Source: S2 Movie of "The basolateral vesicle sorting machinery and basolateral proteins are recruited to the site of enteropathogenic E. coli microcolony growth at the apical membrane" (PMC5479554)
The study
The authors infect cultured MDCK (dog kidney epithelial) cells with enteropathogenic E. coli (EPEC), which grows as microcolonies on the host cell surface, and examine host membrane proteins and vesicle trafficking machinery during infection.

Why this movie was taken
To follow a pulse of newly made membrane protein. Subconfluent cells on collagen-coated coverslips were transiently transfected with VSVG3-SP-GFP, a temperature-sensitive protein normally sorted to the basolateral membrane. It was held in the ER at 40°C, then in the trans-Golgi network at 20°C for 2 h, then released at 37°C. Infected cells had received EPEC for 3 h at 40°C before the 20°C step. Left column: EPEC-infected; right column: uninfected. Top row: DIC (cells and bacteria); bottom row: GFP in inverted contrast (darker means more signal). 100x objective, one frame per minute; the printed clock runs from 15 to 95 min, counted from the start of the 37°C incubation. No scale bar is visible; expression varies between transfected cells.

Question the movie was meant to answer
How does the distribution of VSVG3-SP-GFP change over time after release, and does it differ between infected and uninfected cells?

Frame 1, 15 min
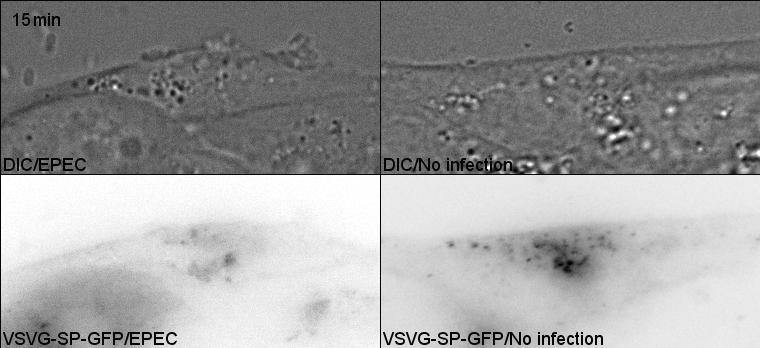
These MDCK cells are about to send one synchronised batch of membrane protein from the Golgi to the surface. At 40°C VSVG3-SP-GFP misfolds and stays in the ER; at 20°C it folds and moves on but collects in the trans-Golgi network (TGN). At 37°C, carriers bud from the TGN, travel largely along microtubules and fuse with the plasma membrane, in polarised MDCK cells mainly the basolateral domain. EPEC attaches from outside and injects effectors through a type III secretion system; in other work these remodel host actin and disturb trafficking. The experiment asks whether infection changes where this cargo goes.

Fifteen minutes into release, both cells still hold much of the pulse inside. The uninfected cell has a dense cluster, probably TGN, with separate puncta spread toward the cell margin, as expected if carriers are already leaving. The infected cell has a fainter, patchier cluster and a few puncta nearer the edge where clumps of bacteria sit, with only weak signal along that edge. Because expression varies between transfected cells, the fainter signal cannot be read as an infection effect. The hazy signal in the infected cell's neighbour may be out-of-focus or ER-retained cargo. No enrichment at the bacteria is clear yet.

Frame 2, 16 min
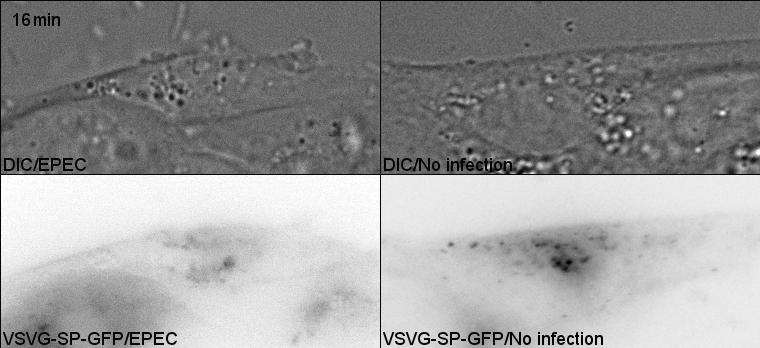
Over this minute, neither cell moves a visible share of the pulse out of its central store. The uninfected cell keeps its dense, probably TGN, cluster. Several puncta near its margin hold almost the same positions, so they are probably paused or tethered carriers, or cargo in endosomes, rather than carriers in transit. In other work, post-Golgi carriers move at around a micrometre per second in bursts, so a one-minute interval would miss most trips and a punctum cannot be safely matched to a single carrier. The puncta around the cluster look fewer and softer, but focus has shifted, so this is not evidence of fusion.

The infected cell likewise keeps its patchy cluster and the weak signal under its free edge. Rod-shaped bacteria in the medium have changed position while the clump at the edge stays, consistent with loose swimmers beside an attached microcolony. VSVG3-SP-GFP still shows no clear build-up beneath those bacteria.

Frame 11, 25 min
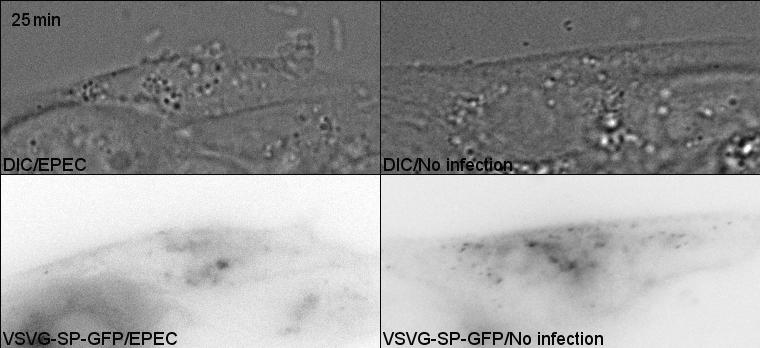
The uninfected cell is now emptying its Golgi store, as expected if carriers leave the TGN faster than cargo arrives. The dense VSVG3-SP-GFP cluster beside the nucleus fades steadily and loses a little over 40% of its contrast with the surrounding cell by 25 min, leaving a thinner, broken ribbon that joins the patch nearer the margin. The signal over the whole cell falls by only a few percent, so most of this cargo has probably spread out rather than bleached, although focus drift could contribute. Puncta beneath the free edge become somewhat more numerous by 23 to 25 min and change arrangement from minute to minute, so many are probably carriers in transit, although some may be endosomes. The free edge has not clearly gained signal, so delivery to the plasma membrane remains an inference.

The infected cell keeps its patchy cluster and brightest spot nearly unchanged, with few peripheral puncta. That could mean slower export, or export balanced by late cargo from the ER; one dim cell cannot decide. A dimmer cell beside it in the infected culture loses about a fifth of the contrast of its compact store, so export is probably not blocked throughout this culture. The attached microcolony persists, and a very faint VSVG3-SP-GFP signal now outlines the host edge there, too weak to call recruitment.

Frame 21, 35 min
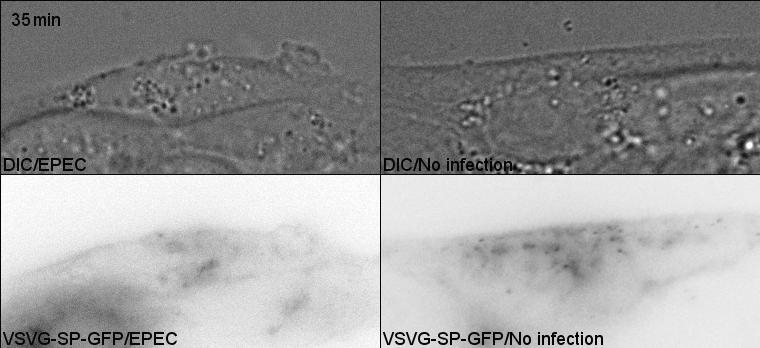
The infected cell is probably now delivering some VSVG3-SP-GFP to its plasma membrane. Thin signal traces parts of its free edge and, faintly from about 32 min and more clearly by 35 min, loops around the bacteria of the attached microcolony. This strengthens the earlier hint of an outline there. The loops probably mark host membrane folded around the bacteria, which would look brighter even without selective delivery, so they do not yet show recruitment. The brightest internal spot softens into a streak, mostly after 33 min, consistent with export from the TGN or its rearrangement, though focus also shifts.

The uninfected cell disperses its store until about 28 min and then holds what remains nearly steady: the ribbon breaks into patches and puncta spread beneath the free edge. A compact punctum near the cluster at 32 min is gone from that spot by 33 min, as expected of a mobile carrier or endosome. A patchy line of VSVG3-SP-GFP along the cell's inner flank, away from the free edge, becomes clearer by 30 to 35 min. It may be a lateral border receiving basolateral cargo, although a small focus change could also reveal it. The free edge itself has no distinct bright line, so fusion there remains unproven.

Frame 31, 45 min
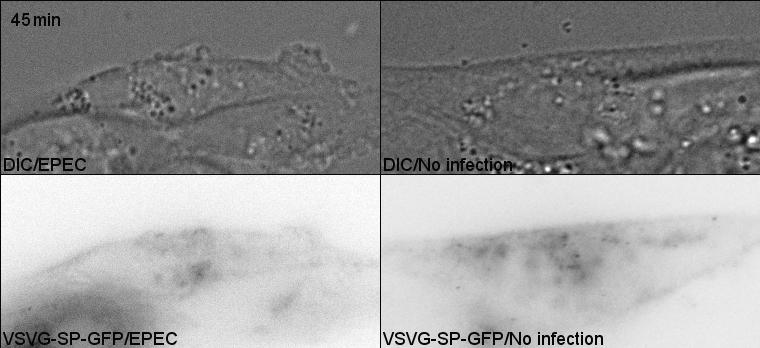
The infected cell now gathers VSVG3-SP-GFP beneath the row of bacteria attached along the middle of its free edge. A small spot near one end of the row, present from about 35 min, is joined from about 41 to 43 min by a short arc near the other end, and both are still there at 45 min. The bacteria-free edge gains nothing similar. Features that stay put for several minutes suit cargo in host membrane indented by the bacteria, or vesicles held just below it, better than passing carriers, although sharper focus could help reveal them. The separate microcolony also keeps its loop outlines, clearest along its outer flank. Signal therefore follows both attachment sites, but folding alone could produce that pattern. The central patches rearrange without clearly emptying.

The uninfected cell probably now has fewer carriers in transit as its pulse runs down. Its bright VSVG3-SP-GFP puncta fall by about a third, mostly before 40 min, and soft patches remain around the former dense store. Fusion with the plasma membrane would remove puncta this way, but endocytosis, bleaching or focus drift could contribute. The line along the inner flank becomes thinner and more continuous, as a lateral border would look, though the DIC does not clearly confirm a contact there. A few isolated puncta still appear and vanish between frames, so some traffic continues.

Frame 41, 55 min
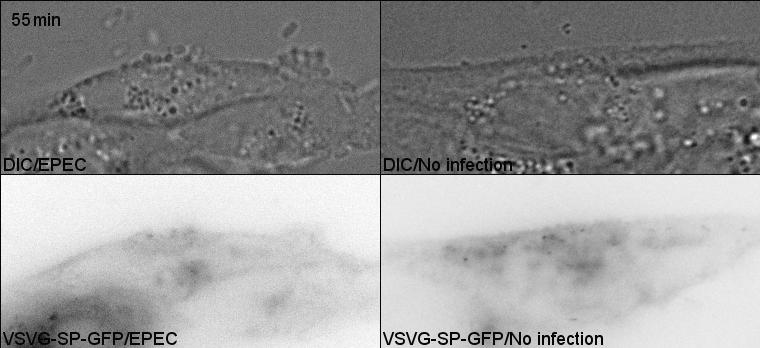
The uninfected cell continues to run down its pulse, but traffic has slowed rather than stopped. Its bright VSVG3-SP-GFP puncta thin by roughly another third, while the few beneath the free edge still come and go from minute to minute without a sustained increase. The patches over the former Golgi store become softer. Late TGN carriers could supply the remaining puncta, but by now some may be endosomes recycling cargo that had already reached the surface. The inner-flank line persists without strengthening, leaving its identity as a lateral border unresolved.

The infected cell retains its central patch, which becomes rounder without clearly emptying. The spots and short arcs of VSVG3-SP-GFP stay close to the same sites beneath the attached row, now for over ten minutes, which makes passing carriers a poor explanation. The separate microcolony keeps a thin outline with a compact spot on its outer flank, and a few bacteria also sit farther along, toward the cell's tip. Cargo at these sites may lie in host membrane folded around bacteria or in vesicles held just below it. Neither site steadily gains signal, so progressive recruitment remains unproven.

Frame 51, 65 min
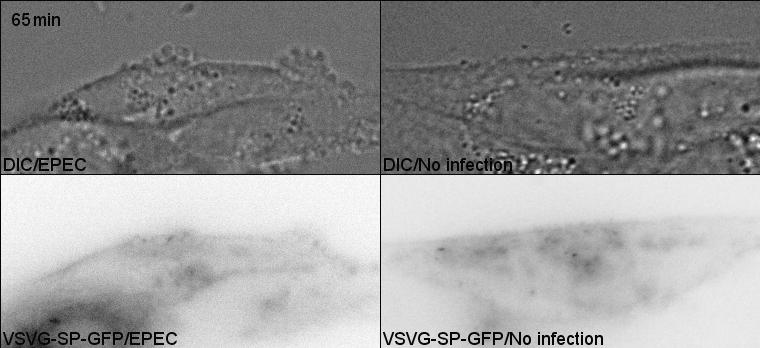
The infected cell probably now holds part of its pulse in the plasma membrane, including membrane away from the bacteria. Between 56 and 58 min the VSVG3-SP-GFP line along the contact with its neighbour, only faint before, becomes distinct and roughly doubles in contrast, and it stays so to 65 min, as expected for basolateral cargo at a lateral border. Such an abrupt gain suggests that a focus change helped reveal it. Signal also traces the bacteria-free slope of the free edge more continuously from about 60 min, although the bright neighbouring cell may add to the lower part of that slope.

Beneath the attached row, which gathers into a more raised clump by 65 min, small spots and a short streak keep close to the sites they have occupied since the mid-forties. This persistence suits folded host membrane or tethered vesicles, but the signal does not clearly grow. The central patch remains, so export is slow or balanced by cargo returning from endosomes or arriving late from the ER.

The uninfected cell spreads its remaining cargo into softer patches. Its peripheral puncta become sparser after about 58 min, but two compact ones at 65 min show that vesicular cargo persists.

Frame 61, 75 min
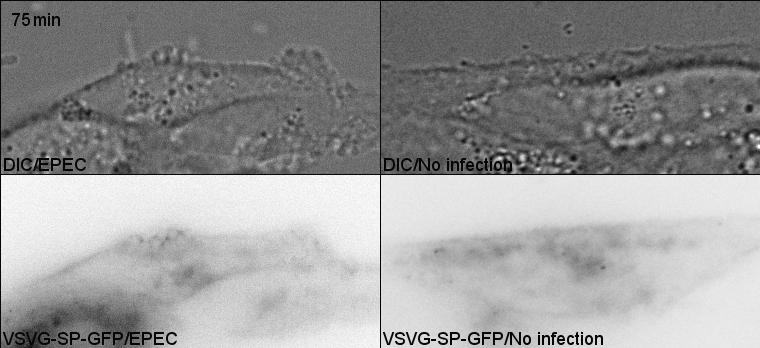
The infected cell now holds VSVG3-SP-GFP in a denser group of spots and short arcs directly beneath the attached row of bacteria, the clearest local enrichment so far. They become more distinct from about 68 min, at sites already occupied for some 25 minutes, and stay through 75 min, while the bacteria-free edge gains no comparable spots. The gain is modest and sharper focus may contribute. The arcs follow the undersides of individual bacteria and could be plasma membrane cupped around them; the spots could be carriers or endosomes held below. In other work EPEC draws recycling endosomes and transferrin receptor, a basolateral protein, to infection sites through its type III secretion system [PMC6615643], so either is plausible, but endosomes and actin are not labelled here. The separate microcolony keeps thinner outlines, so enrichment is uneven between sites. The central patch persists, so the cell still has cargo available to supply the surface.

The uninfected cell keeps soft central patches, a few isolated puncta and diffuse signal along its free edge, with no similar focal cluster. A thin curved line becomes clearer along another stretch of its inner flank by 75 min, probably lateral membrane. The contrast between the cells suits a local effect of bacteria, but it rests on one cell each.

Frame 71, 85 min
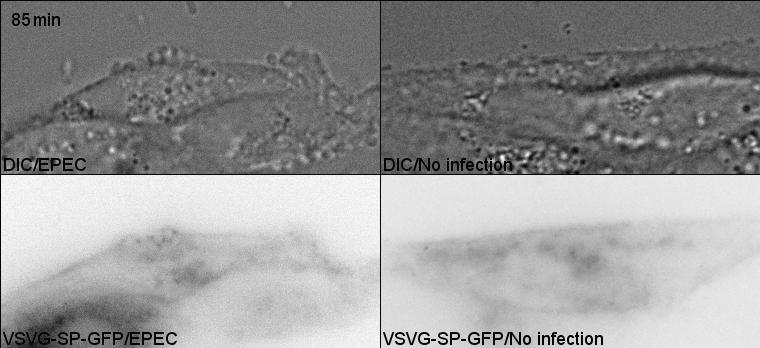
The infected cell now wraps at least one bacterium of the attached row in VSVG3-SP-GFP-bearing membrane. From about 77 to 79 min the arcs at one site meet in a small ring about the width of a bacterium, and the ring stays in place through 85 min. That favours cupped plasma membrane over passing vesicles, although brighter spots on its rim could be docked vesicles. The pool beneath the row does not visibly enlarge, so steady delivery may be matched by endocytosis. Beyond the separate microcolony, bacteria now crowd the edge down to the cell's tip, and signal there strengthens by about a fifth while the bacteria-free edge hardly changes. Host membrane gathered beneath newly attached bacteria would fit. The central patch remains, but the dimmer neighbour, also increasingly covered by bacteria, loses about half the contrast of its compact store without losing much signal overall. Late export could do this, as could the store leaving focus.

The uninfected cell forms no focal cluster at its free edge. Its compact punctum beside the central patch is gone by 77 min, as expected of a mobile carrier or endosome, while one near the tapered end lingers until about 82 min before fading. The curved line along its inner flank strengthens slightly.

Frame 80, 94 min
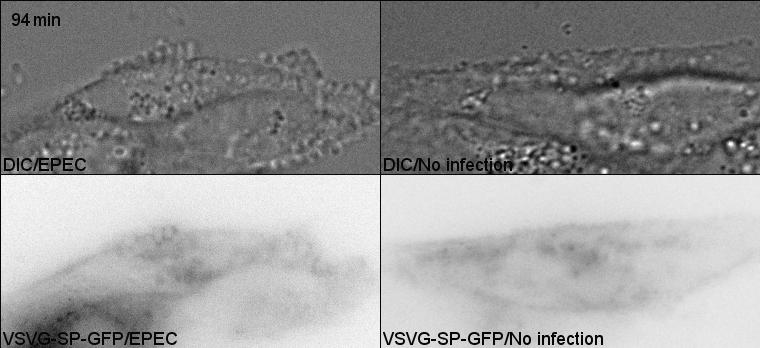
The infected cell keeps its local VSVG3-SP-GFP pool beneath the attached row to the end of this interval, with membrane wrapping the better-supported explanation. The bacterium-sized ring seen at 79 min remains at the same site, and from about 91 min a second loop adjoins it in several frames, as expected if cargo-bearing plasma membrane cups neighbouring bacteria; vesicles docked below could still contribute. The separate microcolony shows similar, slightly fainter loops, so the difference between sites is probably one of degree. Bacteria go on spreading around the cell's tip and over the neighbour, whose compact store has now largely dispersed. The row's pool does not clearly grow, and the central patch persists, so delivery may be balanced by endocytosis and recycling.

The uninfected cell still forms no focal cluster. Its central patches soften and compact puncta are nearly gone. The thin line along its inner flank continues the gradual rise under way since the seventies, and much of it roughly follows a boundary now visible in DIC. This strengthens the case for basolateral cargo at a lateral contact, although slow focus drift could help reveal it. The infection contrast still rests on one cell each.

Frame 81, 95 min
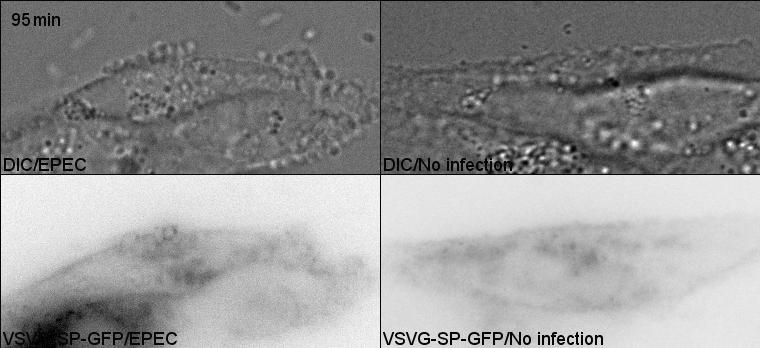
The infected cell ends the movie with VSVG3-SP-GFP in host membrane that probably cups individual bacteria of the attached row. The bacterium-sized ring, closed or nearly so since about 79 min, is still in place, with a brighter spot on its rim that could be a docked vesicle or a membrane fold. A ring that lasts a quarter of an hour around an attached bacterium supports wrapping over a chance arrangement of vesicles. The whole infected field looks denser in this last frame because the display contrast has changed, so neither the ring nor the central patch has gained cargo in this minute. Rod-shaped bacteria are in the medium while the row stays put, so the loops belong to attached bacteria. The separate microcolony keeps its outlines, and the central patch still holds cargo after 95 min.

The uninfected cell does not visibly change: soft central patches, diffuse edge signal and the inner-flank line remain, with no focal cluster. Overall, cargo disperses without infection, whereas part of it lingers at bacterial attachment sites. Whether those sites attract carriers, slow endocytosis or simply fold more membrane stays open, with one cell each.

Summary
VSVG3-SP-GFP folds and exits the ER at 20°C, collects in the TGN, and at 37°C leaves in carriers that fuse with the plasma membrane; this route is known from other work. At 15 min both MDCK cells hold cargo in a central, probably TGN, store. The uninfected cell disperses its dense cluster fastest before about 28 min. The store loses about two thirds of its contrast by 95 min while the whole cell loses only about a tenth of its signal, so cargo mostly spreads out. Puncta near its margin thin gradually from about 35 min and are rare by 85 min. It ends with soft patches, diffuse edge signal and a line along its inner flank, clearer from about 75 min and probably a lateral contact. The infected cell keeps its patchy store. Loops outline the separate microcolony by 35 min and persist. Spots and arcs gather beneath the attached row from about 41 to 43 min, sharpen from about 68 min, and at one site close into a bacterium-sized ring by about 79 min that lasts to the end. A line along its contact with a neighbour becomes distinct at 56 to 58 min. Host membrane probably cups the bacteria. Individual fusion events were not resolved.

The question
The movie answers partly. Without infection, VSVG3-SP-GFP goes from a compact store (15 min) to peripheral puncta (35 min), fewer puncta (55 min) and then diffuse and flank signal without a focal cluster (85 and 95 min). With EPEC, some cargo lies at bacterial attachment sites: small spots and arcs at 45 and 55 min, a denser group at 75 min and a ring at 85 and 95 min. The distribution therefore differs between these two cells. In other work EPEC draws recycling endosomes and transferrin receptor to infection sites [PMC6615643], but this movie does not show whether bacteria attract carriers, slow endocytosis or merely fold more membrane into the focal plane. Export rates cannot be compared, because expression, focus and bleaching vary and there is one main cell per condition.

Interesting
First, cargo signal follows the bacteria as they spread. The row has the clearest ring, the separate microcolony keeps thinner outlines, and signal at the cell's tip strengthens as bacteria crowd there. Attachment age or effector delivery might set local retention. I am fairly sure of the pattern, less so of its cause. Z-stacks with an actin or Tir label and a general membrane dye would separate recruitment from folding.

Second, the infected cell's central patch keeps its peak brightness to 95 min, yet a dimmer neighbour in the same culture disperses its compact store between about 70 and 94 min. Infection could slow TGN exit in some cells, or endosomes could return cargo; focus or cell shape could also hide a store. Confidence is low. TGN and recycling-endosome markers, cycloheximide and many expression-matched cells would test this.

Third, the bright neighbour in the infected field becomes denser near its nucleus, mostly by about 75 min, while its overall haze hardly changes; the extra density at 95 min is a display change. Cargo moving from ER to Golgi could explain this, as could late synthesis or focus. I am fairly sure of the increase, unsure of its origin. Cycloheximide, ER and Golgi markers and total-cell intensity from z-stacks would discriminate.

